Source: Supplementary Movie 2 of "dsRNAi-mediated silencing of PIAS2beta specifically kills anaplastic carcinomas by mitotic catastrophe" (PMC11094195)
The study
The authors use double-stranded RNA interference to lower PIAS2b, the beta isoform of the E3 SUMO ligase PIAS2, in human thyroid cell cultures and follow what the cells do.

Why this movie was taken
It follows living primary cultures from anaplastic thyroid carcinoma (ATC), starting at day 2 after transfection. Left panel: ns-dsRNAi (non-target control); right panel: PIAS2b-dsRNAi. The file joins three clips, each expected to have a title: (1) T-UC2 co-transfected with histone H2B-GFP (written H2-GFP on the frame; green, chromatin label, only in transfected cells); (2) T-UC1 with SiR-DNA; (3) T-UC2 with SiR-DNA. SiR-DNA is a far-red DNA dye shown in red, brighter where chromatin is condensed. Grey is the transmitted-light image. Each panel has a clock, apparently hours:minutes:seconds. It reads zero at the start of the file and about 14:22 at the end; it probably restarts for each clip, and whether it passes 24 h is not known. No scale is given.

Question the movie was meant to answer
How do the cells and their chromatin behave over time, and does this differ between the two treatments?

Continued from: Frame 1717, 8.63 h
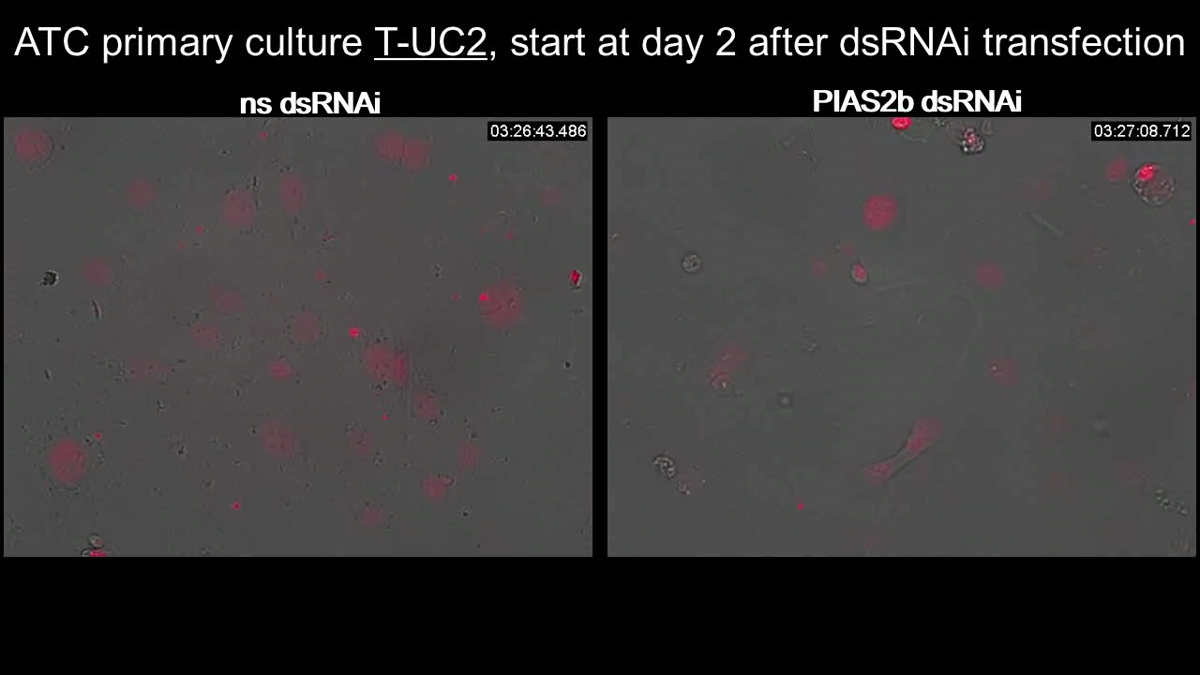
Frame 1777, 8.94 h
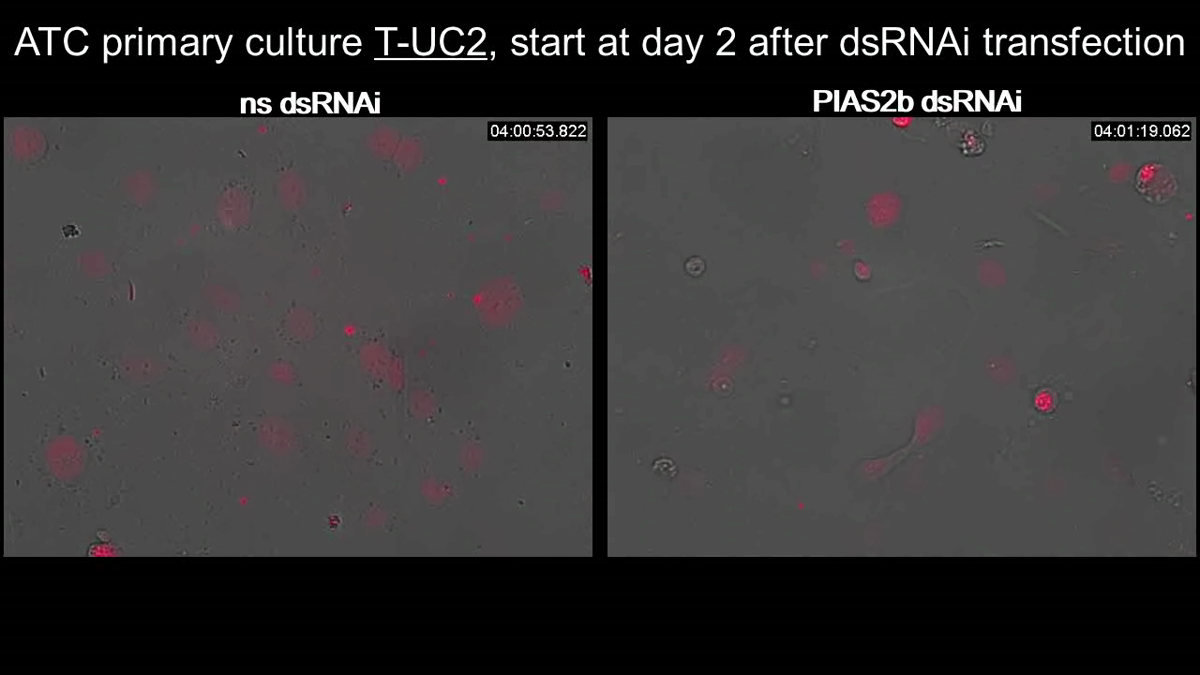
A PIAS2b-dsRNAi cell collapses into a round body with coarsely speckled chromatin. A faint, broad nucleus lies at its site until 3 h 40 min, brightening slightly near the end. By 3 h 43 min it has been replaced by a brighter, ragged patch with granular edges, shifted by about a nuclear width, and within 17 min this is a compact, bright mass in a round body with a clear rim. No nucleus of that brightness remains at the old place, so this is probably one spread cell contracting and not a detached cell settling into focus. Such speed, from spread to compact in about 20 min, favours a contractile death programme, although rapid rounding with condensation at mitotic entry cannot be excluded.

The tapered cell thins at its waist, with SiR-DNA signal now mainly at both ends, which supports two separate nuclei being drawn apart while the cytoplasm between them stays connected. The swollen pyknotic cell remains largely unchanged.

Control nuclei remain intact in interphase. A granular body with bright, fragmented-looking chromatin comes further into view at the control field edge, suggesting some death there too.

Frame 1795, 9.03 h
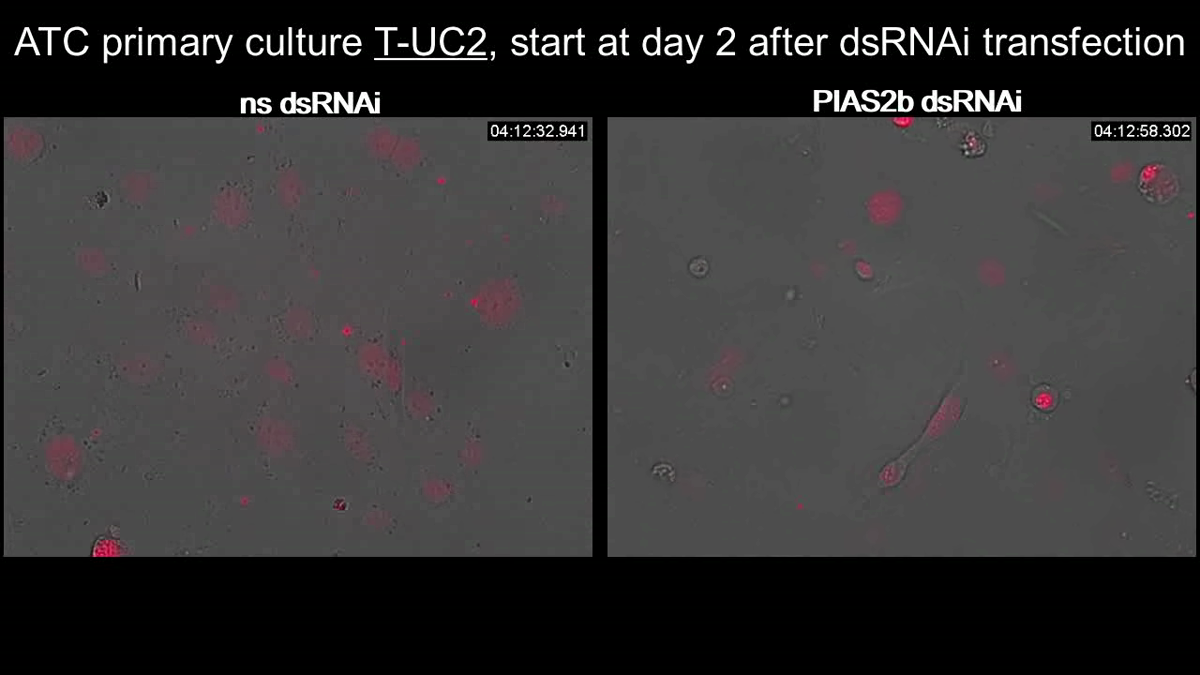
The tapered PIAS2b-dsRNAi cell is still alive enough to change shape: within about six minutes its lower end draws into a compact body with a small, outlined nucleus, while its upper end becomes a slim spindle with an elongated nucleus and a thin process. Two separate nuclei joined by a narrow strand are now clear. They could belong to a binucleate cell pulling itself apart, to daughters still linked by a bridge, or to two cells in contact. No chromosome condensation or anaphase has occurred in this clip, so any division that produced them came before imaging. Part of the sharpening may be focus.

The round cell with speckled chromatin neither divides nor visibly fragments further, and the swollen pyknotic cell is unchanged; 12 minutes is too short to separate slow death from mitotic delay.

Control nuclei stay in interphase. The control body at the field edge keeps its coarse, clumped chromatin, still suggesting death.

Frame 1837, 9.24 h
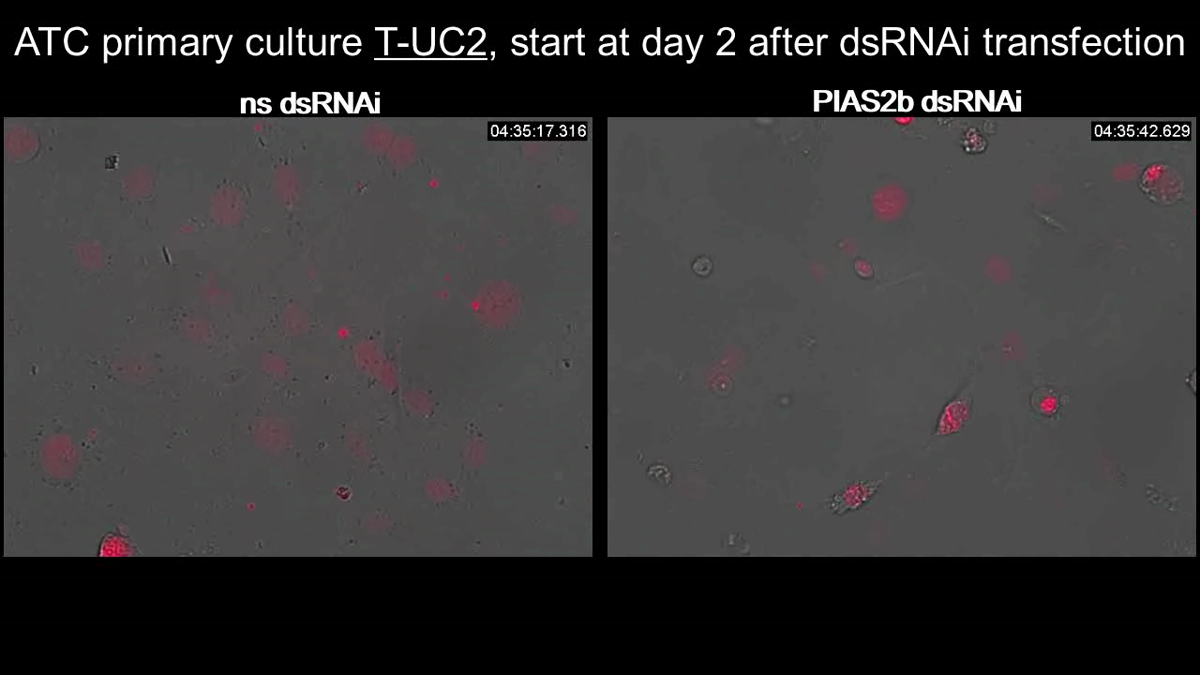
The tapered PIAS2b-dsRNAi pair contracts, and both halves do so almost together. Until about 4 h 26 min each end keeps an elongated nucleus as the lower one pulls away. By 4 h 29 min both bodies have drawn in and their chromatin is turning coarse and brighter, while the link thins to a beaded strand that is no longer visible by 4 h 36 min. The lower body's edge becomes ragged and granular; the upper one stays tapered. No metaphase plate or anaphase is visible. Contraction with a ragged edge suits an apoptosis-like death, probably with actomyosin tension and loss of adhesion, but loss of the link, rounding and coarsening of chromatin together would also mark entry into prophase, and these minutes do not separate the two.

The synchrony suggests that the two nuclei shared cytoplasm, as in a binucleate cell or bridged daughters, and so received the same signal, whether to die or to enter mitosis, although two touching cells could also change together.

The round speckled cell keeps compact chromatin without dividing, and the swollen pyknotic cell changes little. Control nuclei remain in interphase over the same 23 minutes, so this sudden change is confined to the knockdown field here.

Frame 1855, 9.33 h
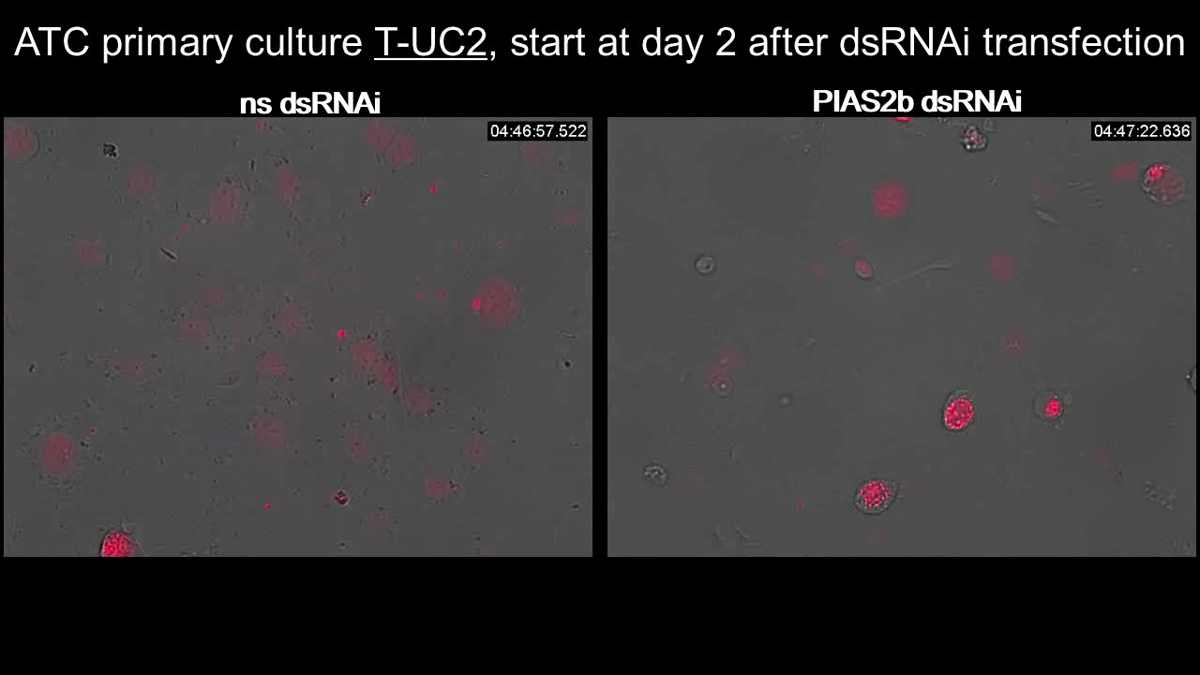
The paired PIAS2b-dsRNAi cells round up almost together, in a way that fits entry into mitosis at least as well as death. At 4 h 35 min the lower body is ragged and the upper one tapered. By 4 h 41 min both have drawn in, and by 4 h 47 min both are smooth and round or oval, with coarse, bright chromatin throughout a broad nuclear area and a thin, clear rim of cytoplasm. Smooth rounding without obvious blebs, and chromatin not collapsed into a few dense balls, suit prophase or prometaphase. Sister nuclei often enter mitosis together, which could explain the synchrony. Rounding also thickens the cells, which may add to the brightening. Alignment and anaphase, or arrest and fragmentation, will decide.

The other round cell keeps its single compact mass in a pale body, suggesting pyknosis. Visible control nuclei stay in interphase, but the control edge body has similar coarse chromatin, so it too could be mitotic.

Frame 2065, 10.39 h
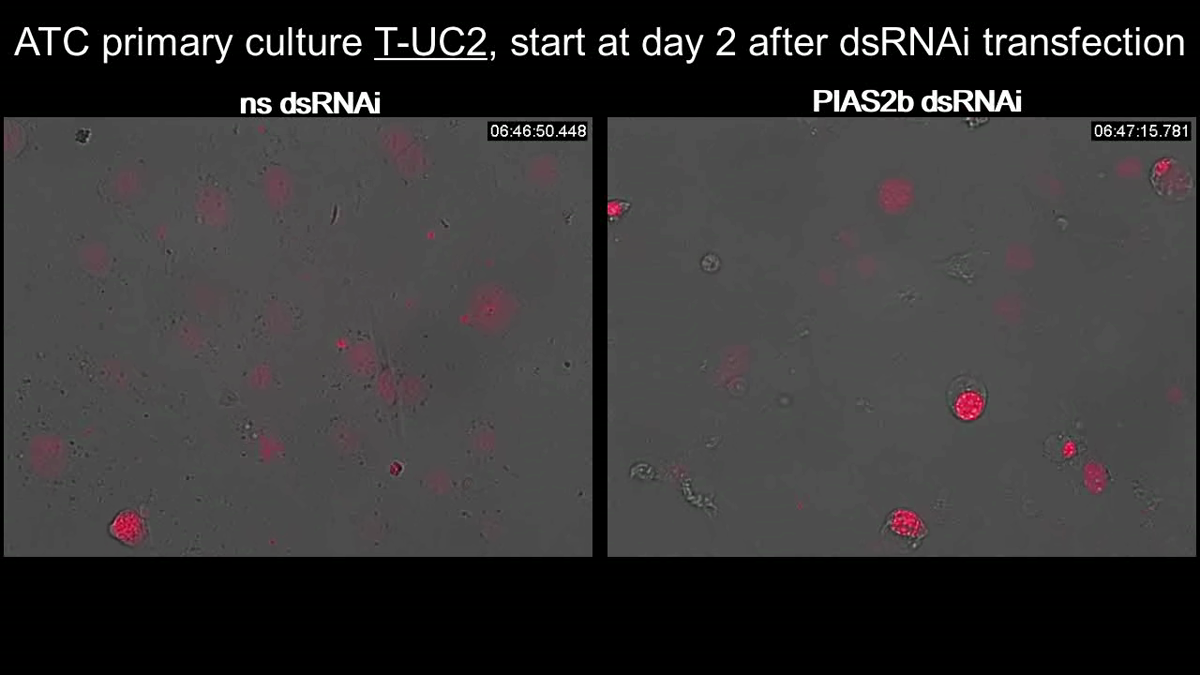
The paired PIAS2b-dsRNAi cells stall without dividing. Between 4 h 47 min and about 5 h 44 min the upper cell's cytoplasm swells into a smooth, pale bubble, pushing the nucleus to one side; it then holds that form for an hour. The lower cell also puts out a pale bubble by 5 h 04 min, which shrinks by 6 h 47 min, leaving it compact and irregular with small surface bumps. Both nuclei stay sharply rounded with coarse, bright chromatin and no alignment or anaphase, which suggests that the envelope is still intact. That fits a cell blocked in prophase as well as a dying interphase nucleus: failing to divide does not separate them. The ballooning, probably from failed ion control and a leaky membrane, which could also admit more SiR-DNA, suggests that death is under way whichever came first.

Beside the round cell with the single compact mass, which now also sits in a pale balloon, a faint nucleus becomes compact and brighter by 6 h 47 min, perhaps the next to fail, although prophase is possible.

Most control nuclei remain in interphase. The control edge cell also keeps coarse chromatin for two hours without dividing, so a similar stall or death probably occurs without knockdown, but more rarely.

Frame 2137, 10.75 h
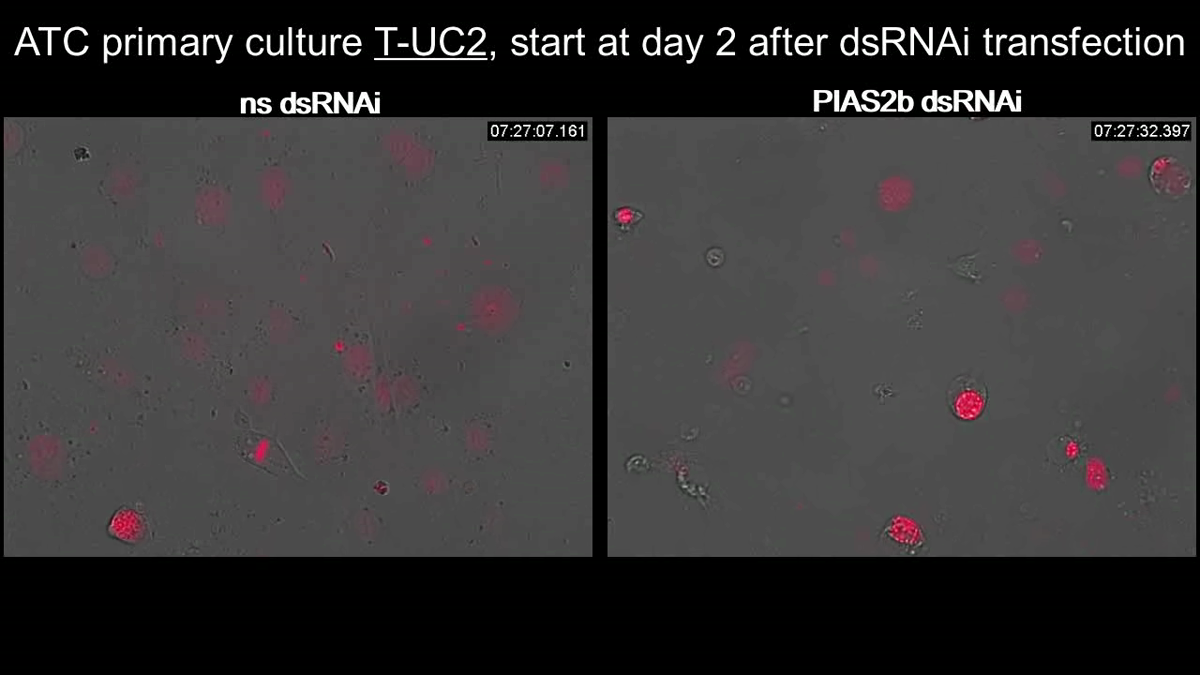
A control T-UC2 cell progresses into mitosis, giving this clip its first clear metaphase figure. Its chromatin is already irregular and brighter than neighbouring nuclei at 6 h 47 min, gathers over the next half hour, and is a compact bar by about 7 h 16 min, which it still holds at 7 h 27 min, as expected when spindle microtubules gather chromosomes at the equator, seen edge-on. Straight lines appearing beside it are probably cell edges or retraction fibres as the cell rounds. Anaphase has not yet occurred, but SiR-DNA evidently doesn't prevent chromosome alignment here.

This control takes about half an hour from irregular condensation to plate, whereas the PIAS2b-dsRNAi pair has kept coarse chromatin without aligning for more than two and a half hours. So the pair is not in a normal, passing prophase: it is either blocked before alignment or dying. The compact nucleus beside the ballooned round cell also forms no plate so far. Another compact, bright body comes further into view at the knockdown field edge and is probably a detached dying cell.

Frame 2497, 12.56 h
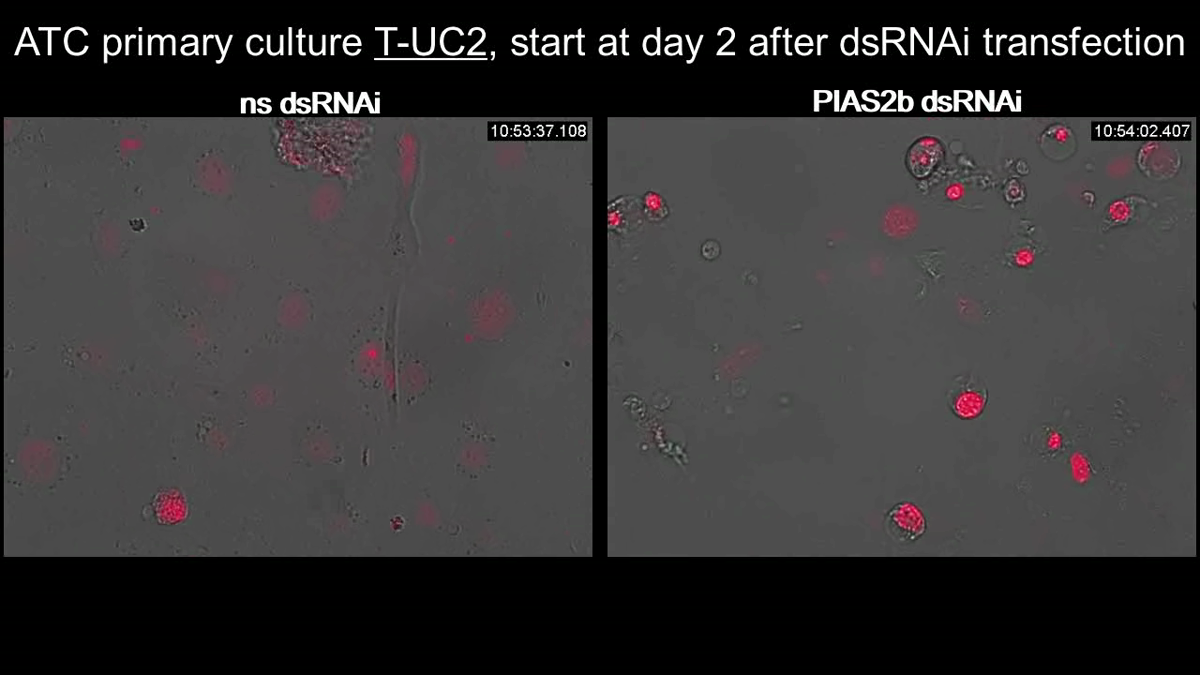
PIAS2b-dsRNAi cells condense their chromatin and die without dividing, and one can be followed through the process. Its diffuse nucleus brightens by about 8 h 10 min, stays an irregular, dense mass for roughly 35 min, then within a few minutes near 8 h 50 min shrinks to a small bright ball beside pale, ballooned cytoplasm. No plate or anaphase appears. This fits pyknosis with failing membrane and ion control; a brief block in early mitosis before the collapse isn't excluded. A second nucleus condenses by 9 h 40 min while its cell stays attached with thin tails, so it skips mitotic rounding and pyknosis fits it better. A third lies in a clear balloon. In the debris clump, a blebbing, granular body gives way to a smooth swollen one by 10 h 54 min, probably apoptosis-like blebbing turning lytic. One spindle-shaped cell survives with a diffuse nucleus, and the earlier condensed pair keeps coarse chromatin undivided.

Control cells complete mitosis. The metaphase plate splits into two masses by 7 h 47 min and a furrow separates the daughters by 7 h 53 min, whose chromatin fades toward interphase within an hour. Another cell's chromosomes gather into a Y-shaped plate by about 9 h, which splits into three clear masses by 9 h 37 min, a tripolar division without knockdown. A DNA-speckled clump drifts in, so controls also contain dead cells.

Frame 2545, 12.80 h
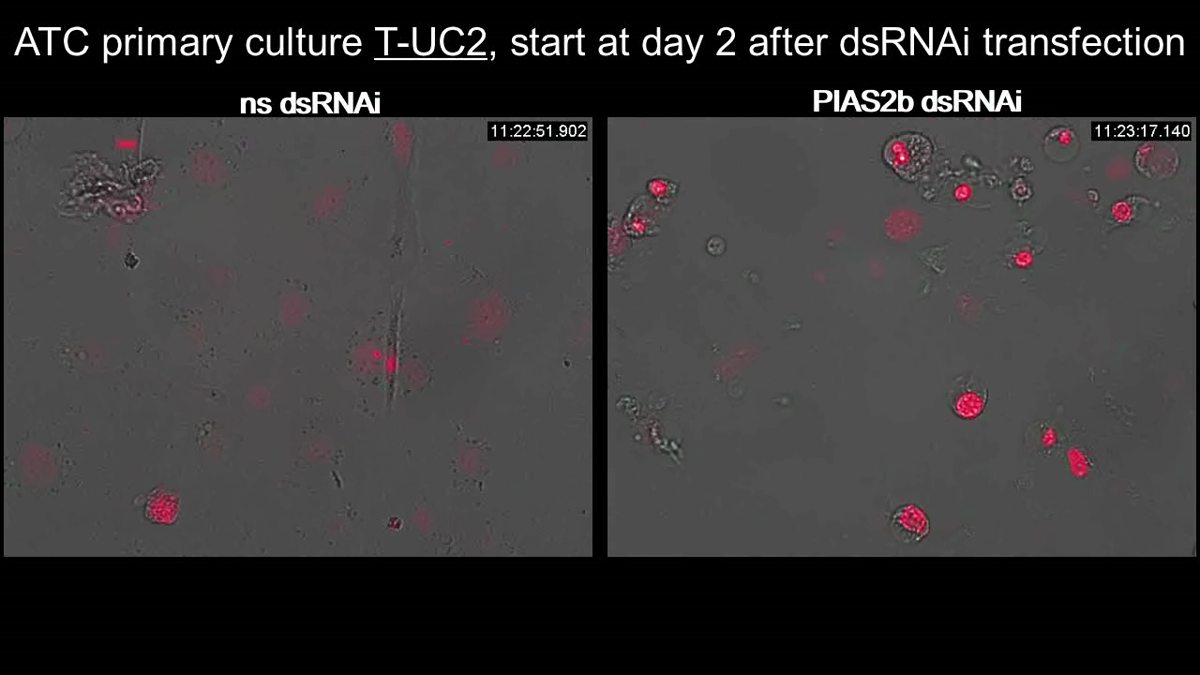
A swollen cell in the PIAS2b-dsRNAi debris clump abruptly changes state. It keeps a sharp, smooth rim with scattered chromatin pieces until 11 h 17 min, but by 11 h 23 min it has shifted, its cytoplasm is coarsely granular throughout and its chromatin is gathered in bright pieces at one side. An outline is still present around the granular body, so it may have rolled or rearranged its contents while losing attachment; a small membrane breach is possible, but SiR-DNA doesn't test membrane integrity. The other condensed nuclei and ballooned cells change little, so collapse is fast but the remains persist. No knockdown cell forms a metaphase plate, while a few diffuse nuclei stay intact.

Another control cell appears to reach metaphase: its compact chromatin sharpens into a short bar by 11 h 10 min, with no anaphase yet. Inside the thin, elongated control cell, the nucleus brightens and shortens by 11 h 23 min, so its chromatin may be condensing while the cell is still stretched; the DNA-bearing speck belongs to its neighbour. The dead clump drifts across the control field, and the coarse-chromatin control cell still doesn't divide.

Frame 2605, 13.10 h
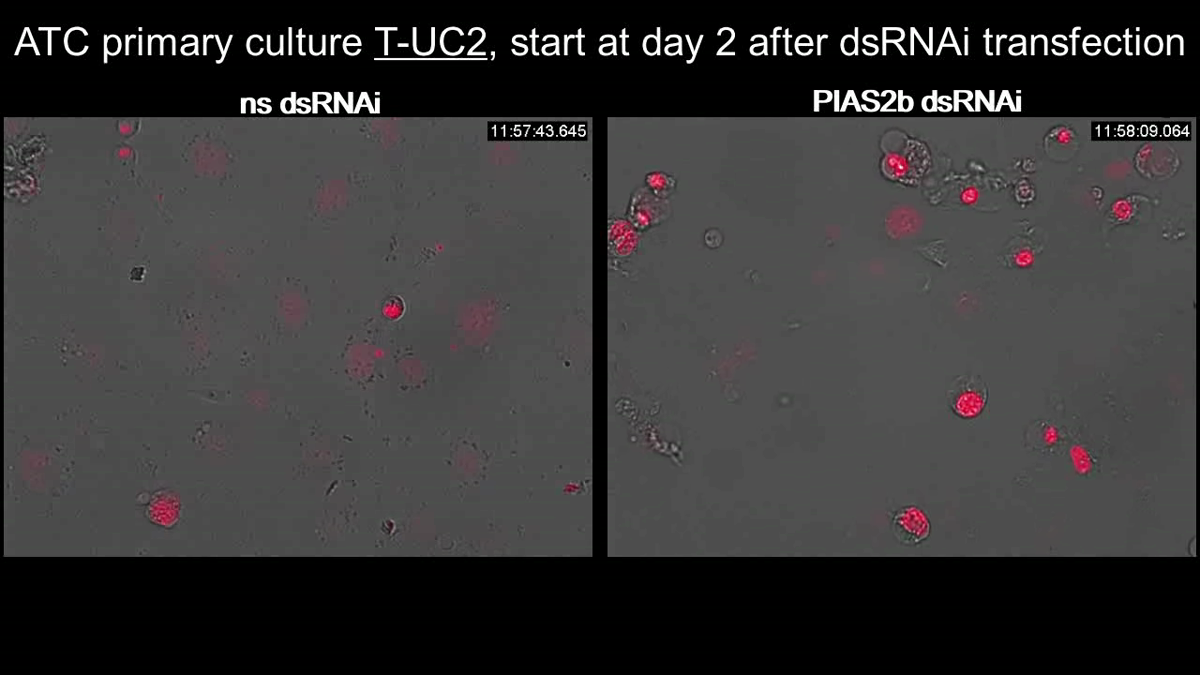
A control T-UC2 cell completes chromosome segregation, while another control cell collapses. The metaphase bar stays intact until 11 h 46 min, then separates into two masses by 11 h 52 min that have moved apart and rounded by 11 h 58 min. This fits anaphase after cohesin cleavage, with the spindle pulling sister chromatids apart. The elongated control cell abruptly retracts within six minutes into a small, rough body, then becomes smooth and round. Its compact chromatin was already bright while it was stretched and forms no plate, favouring pyknotic death over mitosis; the neighbouring speck stays behind.

In the PIAS2b-dsRNAi culture, an edge cell's hazy nucleus turns coarse and bright by 11 h 58 min, resembling the earlier failing pair, though prophase or rolling into focus is possible. The granular cell in the debris clump grows a clear bubble by 11 h 46 min, so some of its membrane still holds and balloons. No plate forms there.

